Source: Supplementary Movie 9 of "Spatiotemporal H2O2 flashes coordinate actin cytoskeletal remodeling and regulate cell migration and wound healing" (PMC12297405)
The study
The authors use cultured human epithelial cell lines to test what DUOX2, a calcium-activated enzyme that makes H2O2, does in cell movement and in closure of scratch wounds.

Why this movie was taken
DUOX2 needs calcium, so calcium was imaged with the dye Fluo4-AM (brighter when bound calcium rises), shown as a red pseudo-colour heatmap; the meaning of the blue pixels is not stated in the text available. Clips run one after another. First, two examples of confluent BxPC3 pancreatic monolayers with their own DUOX1/2 (spinning disk, 20X, scale bar 100 µm). They are scratched with a P10 pipette tip during imaging; tip pressure briefly costs signal and focus. Then come higher-magnification clips (63X per the legend, Olympus FV3000) of BxPC3 cells, then of H661 lung cells engineered to express active DUOX2 (labelled "H661 Fluo4"). Scale for these is not stated. Printed clocks are in seconds and belong to separate recordings.

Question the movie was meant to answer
Does calcium change in a monolayer after scratching, when and where, and does it change in single cells in relation to movement of their edges?

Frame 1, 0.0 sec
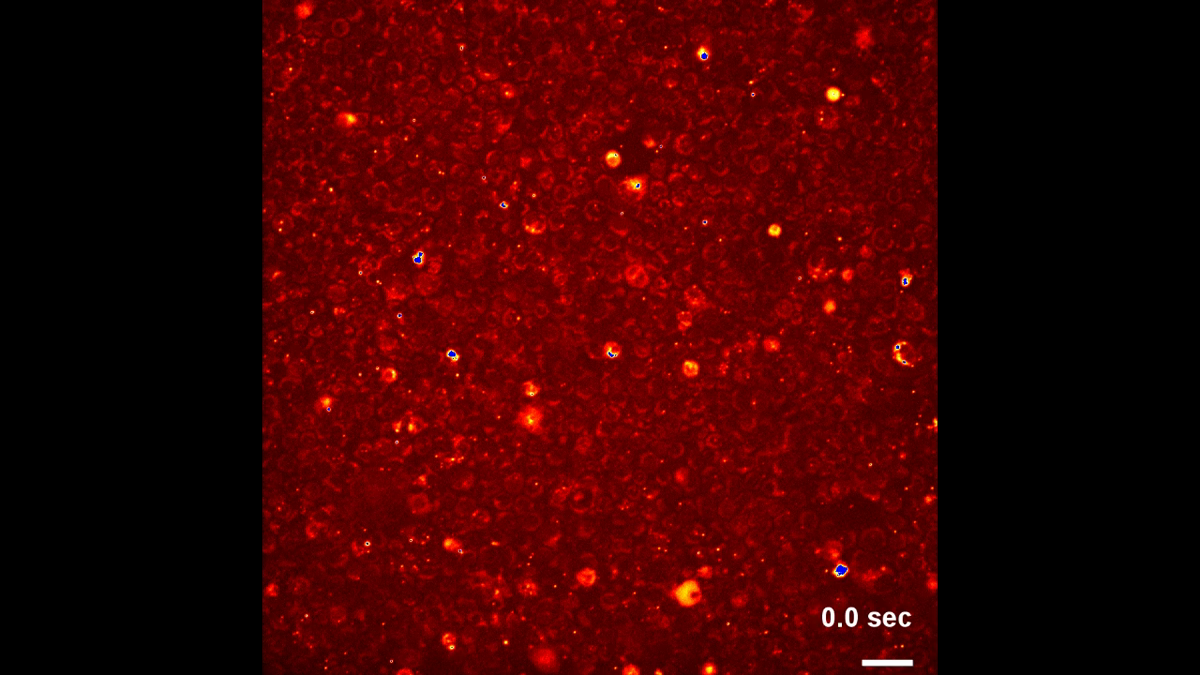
This is a confluent sheet of BxPC3 pancreatic epithelial cells at rest, with no wound yet. Such cells normally hold cytosolic calcium near 100 nM, against roughly millimolar calcium outside, by pumping it out across the plasma membrane and into the endoplasmic reticulum. That steep gradient lets a brief opening of channels, or a tear in the membrane, raise calcium within seconds. DUOX2 can read such a rise: calcium binding to its cytosolic EF-hands switches on electron transfer from NADPH to oxygen, making H2O2 at the outer cell surface. The scratch will test whether injury supplies that calcium signal, and how far it spreads. In other epithelia, damaged cells admit calcium directly and release ATP, which triggers store release in intact neighbours.

For now, Fluo4 is dim in nearly all cells, many of them faint rings or arcs around darker centres, with no gradient or patch of coordinated activity, as expected for low resting calcium. A few scattered, mostly rounded cells are much brighter. They are probably stressed, dying or loosely attached cells with high calcium or extra dye, though spontaneous transients are possible; one frame cannot separate these. Fluo4 is not ratiometric, so brightness also depends on dye loading and focus.

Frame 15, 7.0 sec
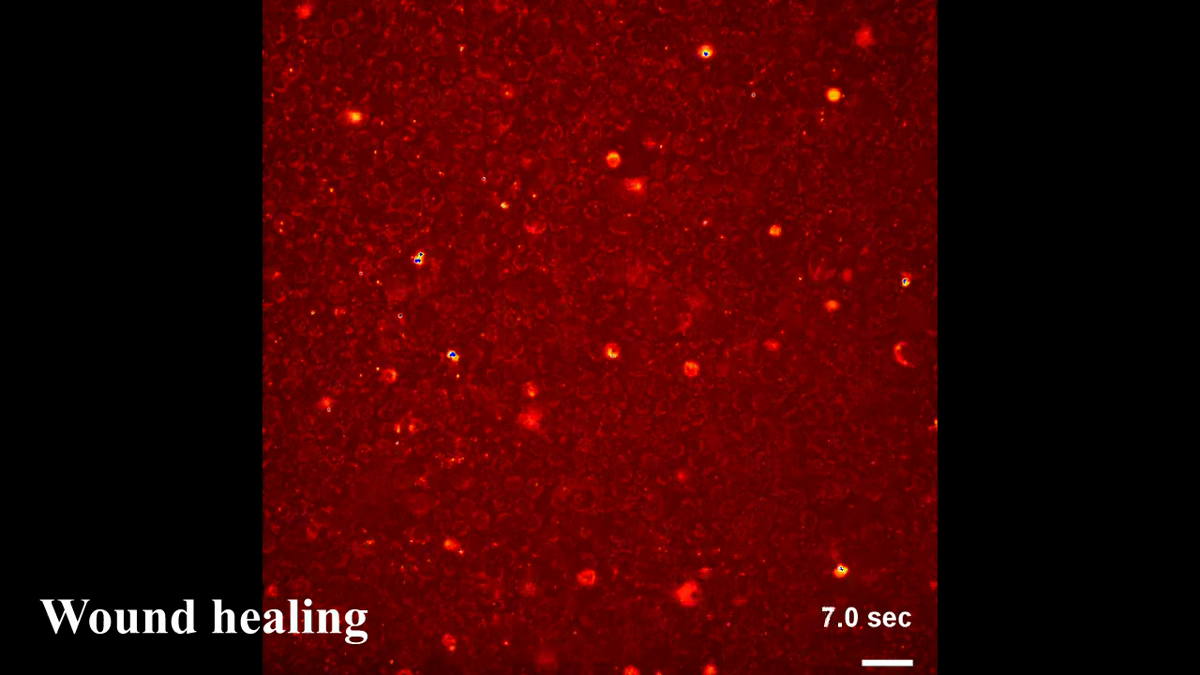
The monolayer stays at resting calcium for about six seconds, then is mechanically disturbed as the scratch begins, with no wound or calcium wave visible yet. Until then Fluo4 is steady in both the dim sheet and the scattered bright cells, so those cells are not firing brief transients; sustained high calcium or extra dye fits better. At 6 sec a few bright cells blur or shift while the surrounding sheet holds still. This supports loose attachment, and they are probably being pushed by medium moving ahead of the tip.

By 7 sec signal drops across the whole field and the cell outlines soften. This fits focus loss under tip pressure; pumps would be unlikely to lower calcium in every cell at once within a second. In other cells, flow and membrane stretch can open channels such as Piezo1, letting calcium in before any tear. No such rise is seen here, but defocus could hide a small one.

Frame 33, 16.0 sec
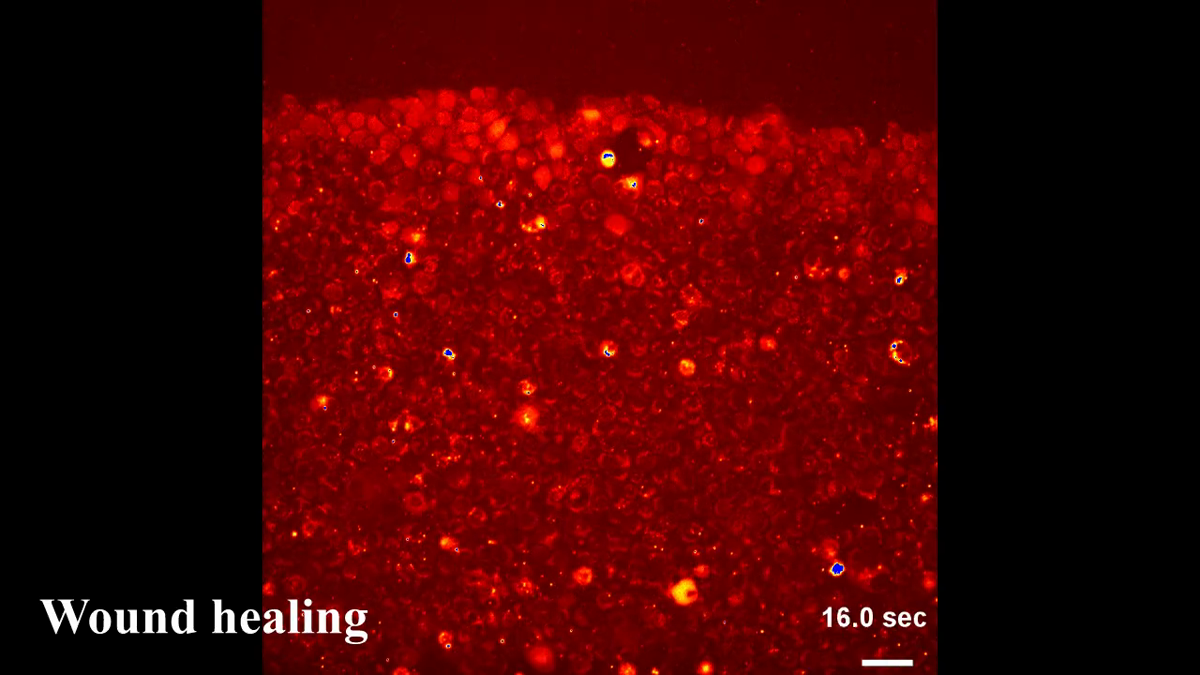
Wounding has now triggered calcium entry or release in the surviving cells beside the cut. Between 14 and 16 sec the tip strips away a strip of the sheet, and Fluo4 brightens in a band several cells deep along the new margin. Whole cell bodies fill in where dim rings had been, as expected if calcium rises through cytosol and nucleus. Distant cells barely change, so refocusing cannot explain the band, although bunching at the margin could add some brightness.

The sheet recovered its signal by 10 sec and stayed quiet until 14 sec, supporting focus loss for the earlier dimming and showing that this first disturbance caused no lasting calcium response. My earlier "scratch begins" marked tip contact or pressure at most; cutting in this field came later.

Margin cells probably admit calcium through tears or stretch-gated channels, while intact rows behind may respond to stretch, released ATP or gap-junction signals. A few isolated cells deeper in also brighten, so response is uneven. This could activate DUOX2 at the margin, but H2O2 is not measured here.

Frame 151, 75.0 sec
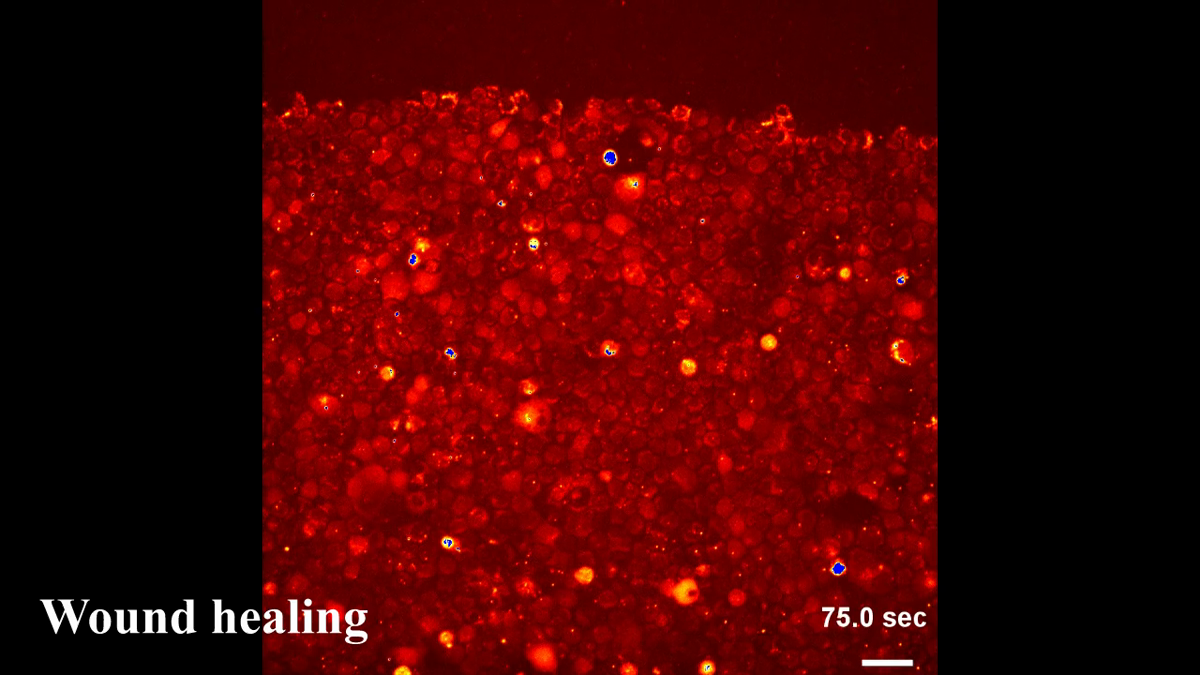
The calcium response sweeps from the wound margin into intact sheet within seconds, slows as it goes, then decays. Cells are filled to about 300 µm from the cut by 17 sec, about 530 µm by 22 sec, 770 µm by 30 sec and, faintly and patchily, about 1 mm by 47 sec, taking the printed bar at face value. The front therefore falls from over 100 µm per second to under 20, with distance growing roughly as the square root of time. That is how a released chemical spreads, but much too fast for free ATP diffusion alone, so fluid stirred by the tip or re-release by cells probably helps. In scratched breast cancer monolayers, destroying ATP or blocking P2Y2 receptors stops the spread beyond the edge (PMC5982755).

One deep cell flares by 32 to 36 sec and fades by about 65 sec, consistent with store release followed by pumping, while others stay elevated. Cells at the margin lose their diffuse signal by 26 to 36 sec, leaving bright rims and fragments. Some have probably leaked dye through torn membranes, so their dimming need not mean calcium recovery; intact rows just behind also fade, more plausibly by clearance.

The margin has not advanced, so calcium signalling precedes any visible closure.

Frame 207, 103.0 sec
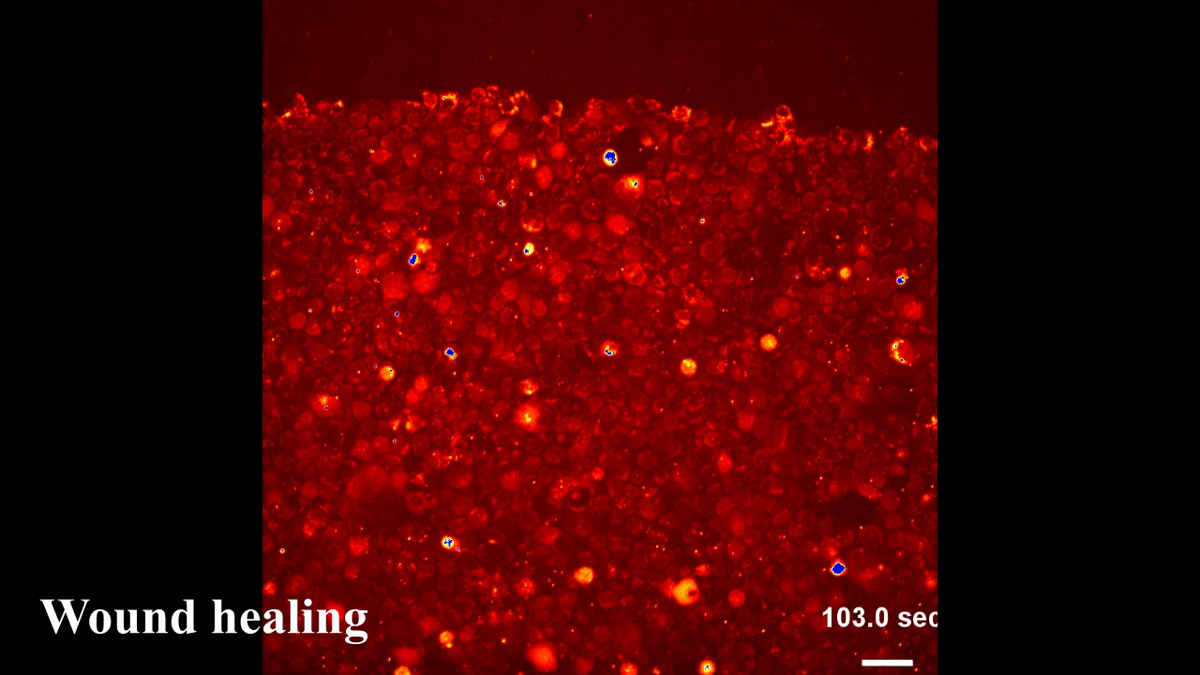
The sheet is now slowly recovering from the wound signal, with no second wave. Over these 28 seconds Fluo4 falls gradually in many intact cell bodies behind the margin, and some cells return to dim rings around darker centres. The rise took seconds, but the decline takes tens of seconds. This fits pumps returning calcium to the endoplasmic reticulum and out of the cell while the trigger wanes, perhaps as extracellular ATP is diluted or hydrolysed. Bleaching could add to a uniform fade, but the decline is uneven: one cell beside the gap near the margin dims clearly, while others stay bright. Those may have continued calcium entry, poorer clearance or extra dye.

Margin cells keep their bright rims and fragments almost unchanged, supporting lasting damage rather than recovery. The edge still has not advanced. Any calcium-driven DUOX2 activity would therefore probably be strongest in the first minute and weaken as calcium falls, before visible closure.

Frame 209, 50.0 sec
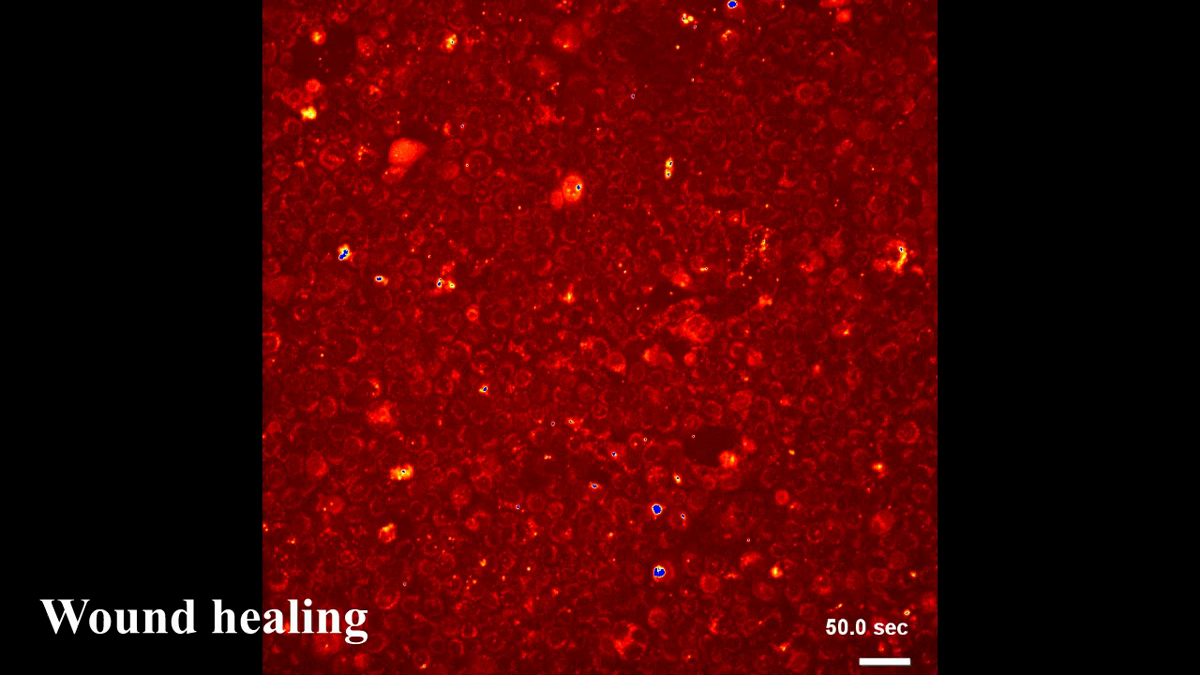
This is a second BxPC3 sheet, still intact and mostly at resting calcium, so the change from the last frame is a change of recording and not recovery or healing of the first wound. Its clock reads 50 sec, yet no cut crosses the field and no band or gradient of Fluo4 marks a wave. Most cells are dim rings around darker centres, like the first sheet before injury.

That makes it a useful comparison: at 103 sec the first sheet still had many filled cell bodies behind its margin, so its calcium had probably not fully returned to rest, although dye loading and focus may differ between recordings.

A few cells here have evenly bright bodies, including one large cell and an adjoining pair. They may be having spontaneous calcium rises or hold extra dye; one frame cannot tell. The small, very bright cells again look stressed or dying, so such cells exist without a local wound.

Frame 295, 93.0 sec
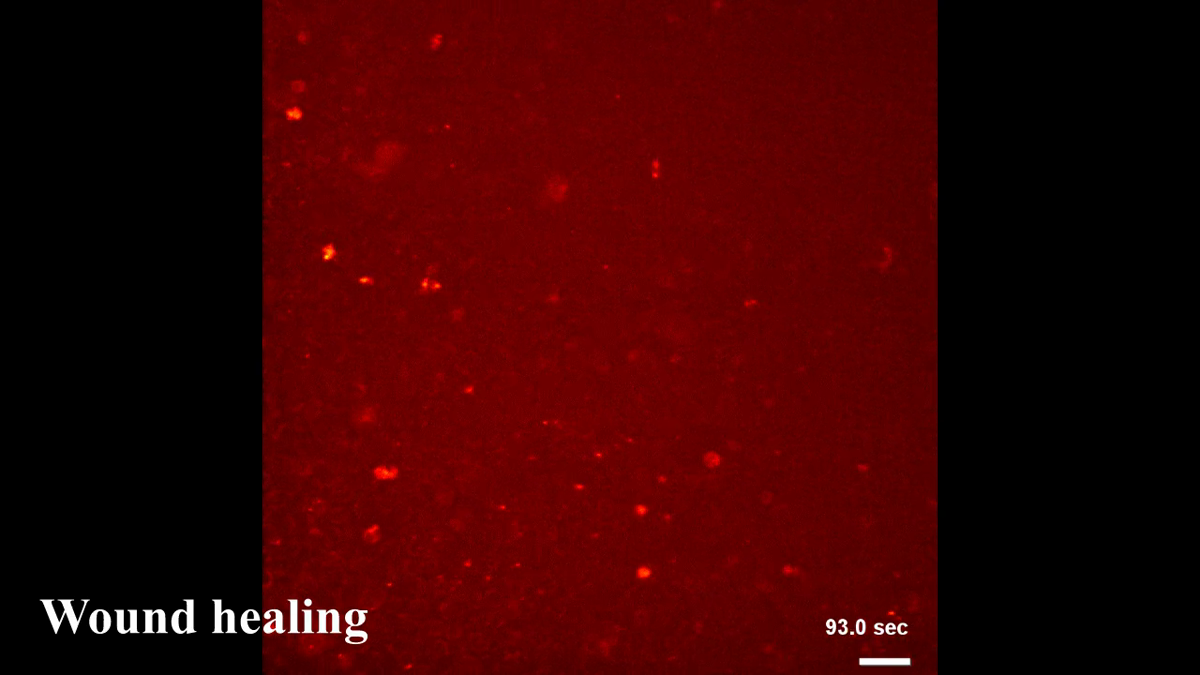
The monolayer stays at resting calcium through repeated mechanical disturbance, before any visible cut. The large bright cell and the adjoining pair hold nearly steady Fluo4 until 85 sec, so brief spontaneous transients are now unlikely; sustained higher calcium or extra dye fits better.

At 86 sec the whole sheet jolts sideways, smearing the image. By 88 to 89 sec it is back in focus, and the cells are still the same dim rings. A second jolt follows at 90 sec, and focus is lost again by 93 sec, when the sheet sits roughly 30 µm from its starting place. All recognizable cells keep their spacing, so this is the dish being pushed, probably by the tip, and not migration or tearing.

The quiet interval at 88 to 89 sec is informative: a shove strong enough to move the dish left no visible calcium rise in the three seconds after it, so this load alone does not open enough channels to show. The dimming at 93 sec is better explained by lost focus than by calcium clearance, and it would hide a small rise at that moment.

Rounded bright cells remain visible while flat neighbours disappear, probably because they stand taller or are simply brighter. They are still held to the sheet.

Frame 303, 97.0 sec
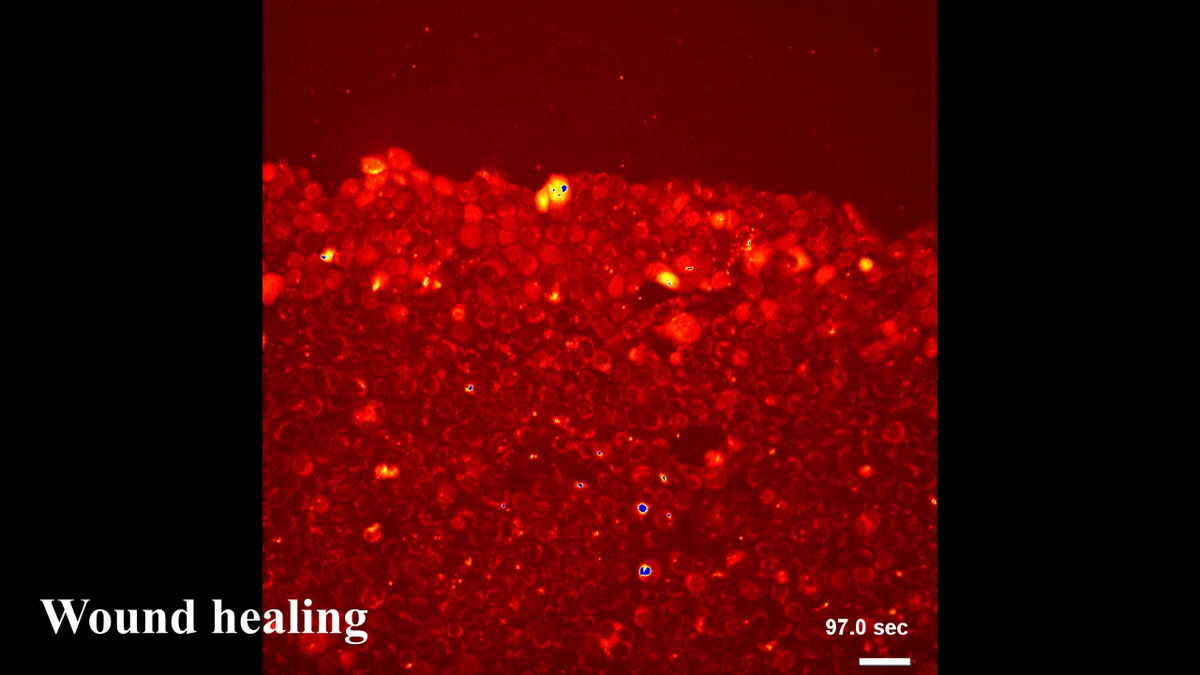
Wounding launches a calcium wave that travels inward from the cut, repeating the first sheet's response with the order now clearer. The tip removes a strip of cells, including bright rounded ones, between 93 and 94 sec. At 94 sec Fluo4 fills mainly the first row or two. Over the next three seconds successive rows fill from dim rings to whole bodies, reaching roughly six rows, or about 250 µm, by 97 sec. The front moves about 70 µm per second by the printed bar, probably as ATP spreads from damaged cells, helped by flow or re-release; gap junctions may contribute. Cells are spaced about 45 µm by that bar, large for this line, so distances and speeds could be overestimated up to about twofold.

Deeper cells are in focus by 94 sec and still ringed, so the preceding load left no sheet-wide rise. That argues against pressure alone being the trigger, though local stretch at the cut could still contribute.

One protruding margin cell flares, then dims within three seconds, probably losing dye through torn membrane or clearing calcium, while another stays bright. A cell beside a small gap several rows in brightens sharply at 97 sec, perhaps from local injury. The margin itself stays put.

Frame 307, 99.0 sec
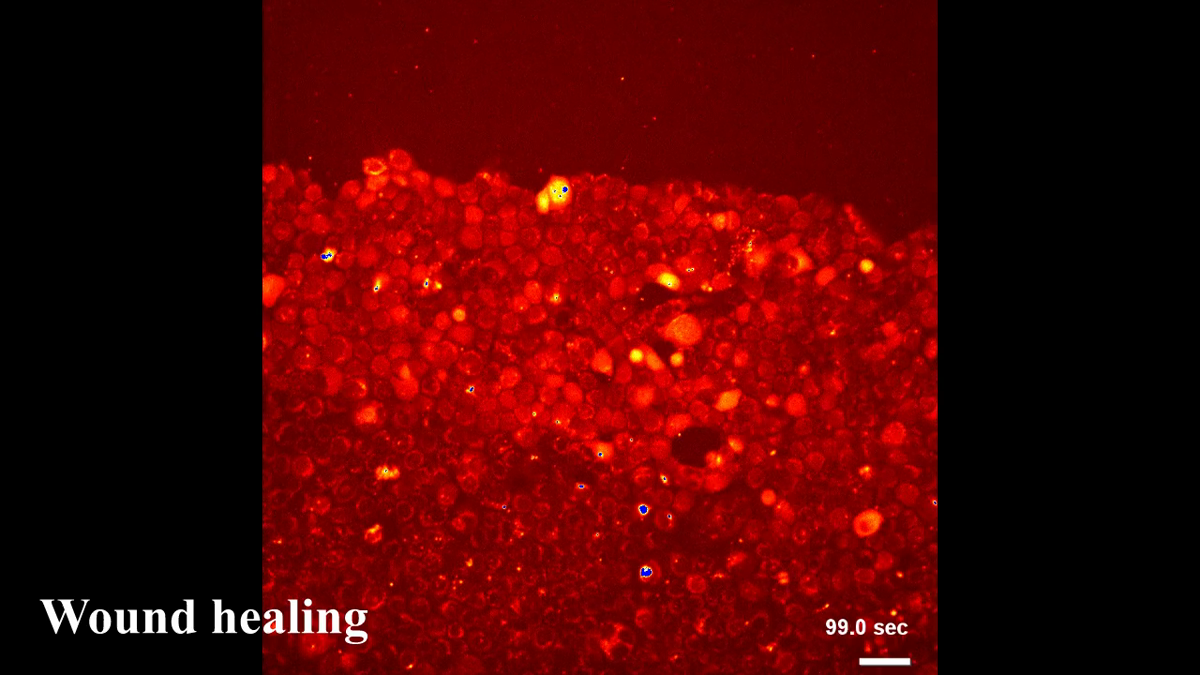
The calcium wave is now sweeping deep into intact sheet faster than before. Between 97 and 99 sec its front goes from about six rows to a dozen or more, reaching roughly 550 µm from the cut, as dim rings fill into whole cell bodies. That is about 150 µm per second by the printed bar, roughly twice the earlier pace. Diffusing ATP should slow with distance, and relayed waves are usually slower, about 7 µm per second in wounded fly epidermis, where gap junctions carry the signal (PMC3629559). Flow stirred by the tip therefore probably carries ATP over the cells, although brief defocus at 98 sec blurs the exact timing.

The front is uneven. Cells around a natural gap fill, and one isolated cell well ahead of the band brightens strongly, as expected if a messenger arrives from the medium and sensitive cells respond first. Store release probably supplies their calcium, since these cells are far from the cut. Most cells beyond the front remain ringed.

Most early rows stay elevated, but one protruding margin cell has emptied to a ring, more consistent with dye leakage than with recovery.

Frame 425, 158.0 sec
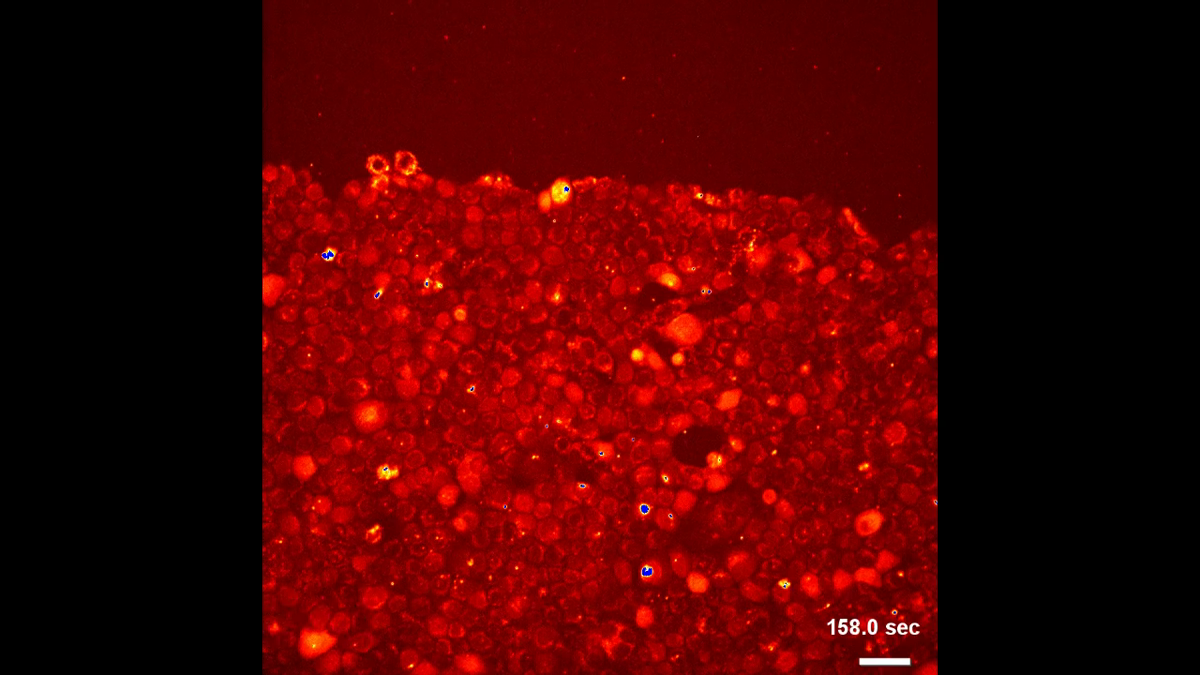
The calcium wave reaches the deep sheet while the rows it crossed first begin to recover. Scattered cells 770 to 870 µm from the cut fill as early as 100 to 102 sec, the deep rows follow by about 108 sec, and one cell about 900 µm away lights up only near 131 sec. The front slows from about 150 to under 50 µm per second and recruits cells one by one, as expected if the messenger thins toward threshold. Freely diffusing ATP would cover only a few hundred µm in this time, so flow or re-release probably carried it.

Individual cells keep their own timing. One beside the natural gap flares at 107 sec and has fallen by about 137 sec; another deep cell rises at 116 sec and fades by about 150 sec. These fit store release followed by pumping, while neighbours that stay bright may have sustained entry. Near the wound, some cells return to dim rings, but the rows there still keep roughly half or more of their peak rise.

Two protruding margin cells remain hollow, supporting dye loss through damaged membrane. The edge has not advanced, so any DUOX2 activation by this calcium rise would precede closure.

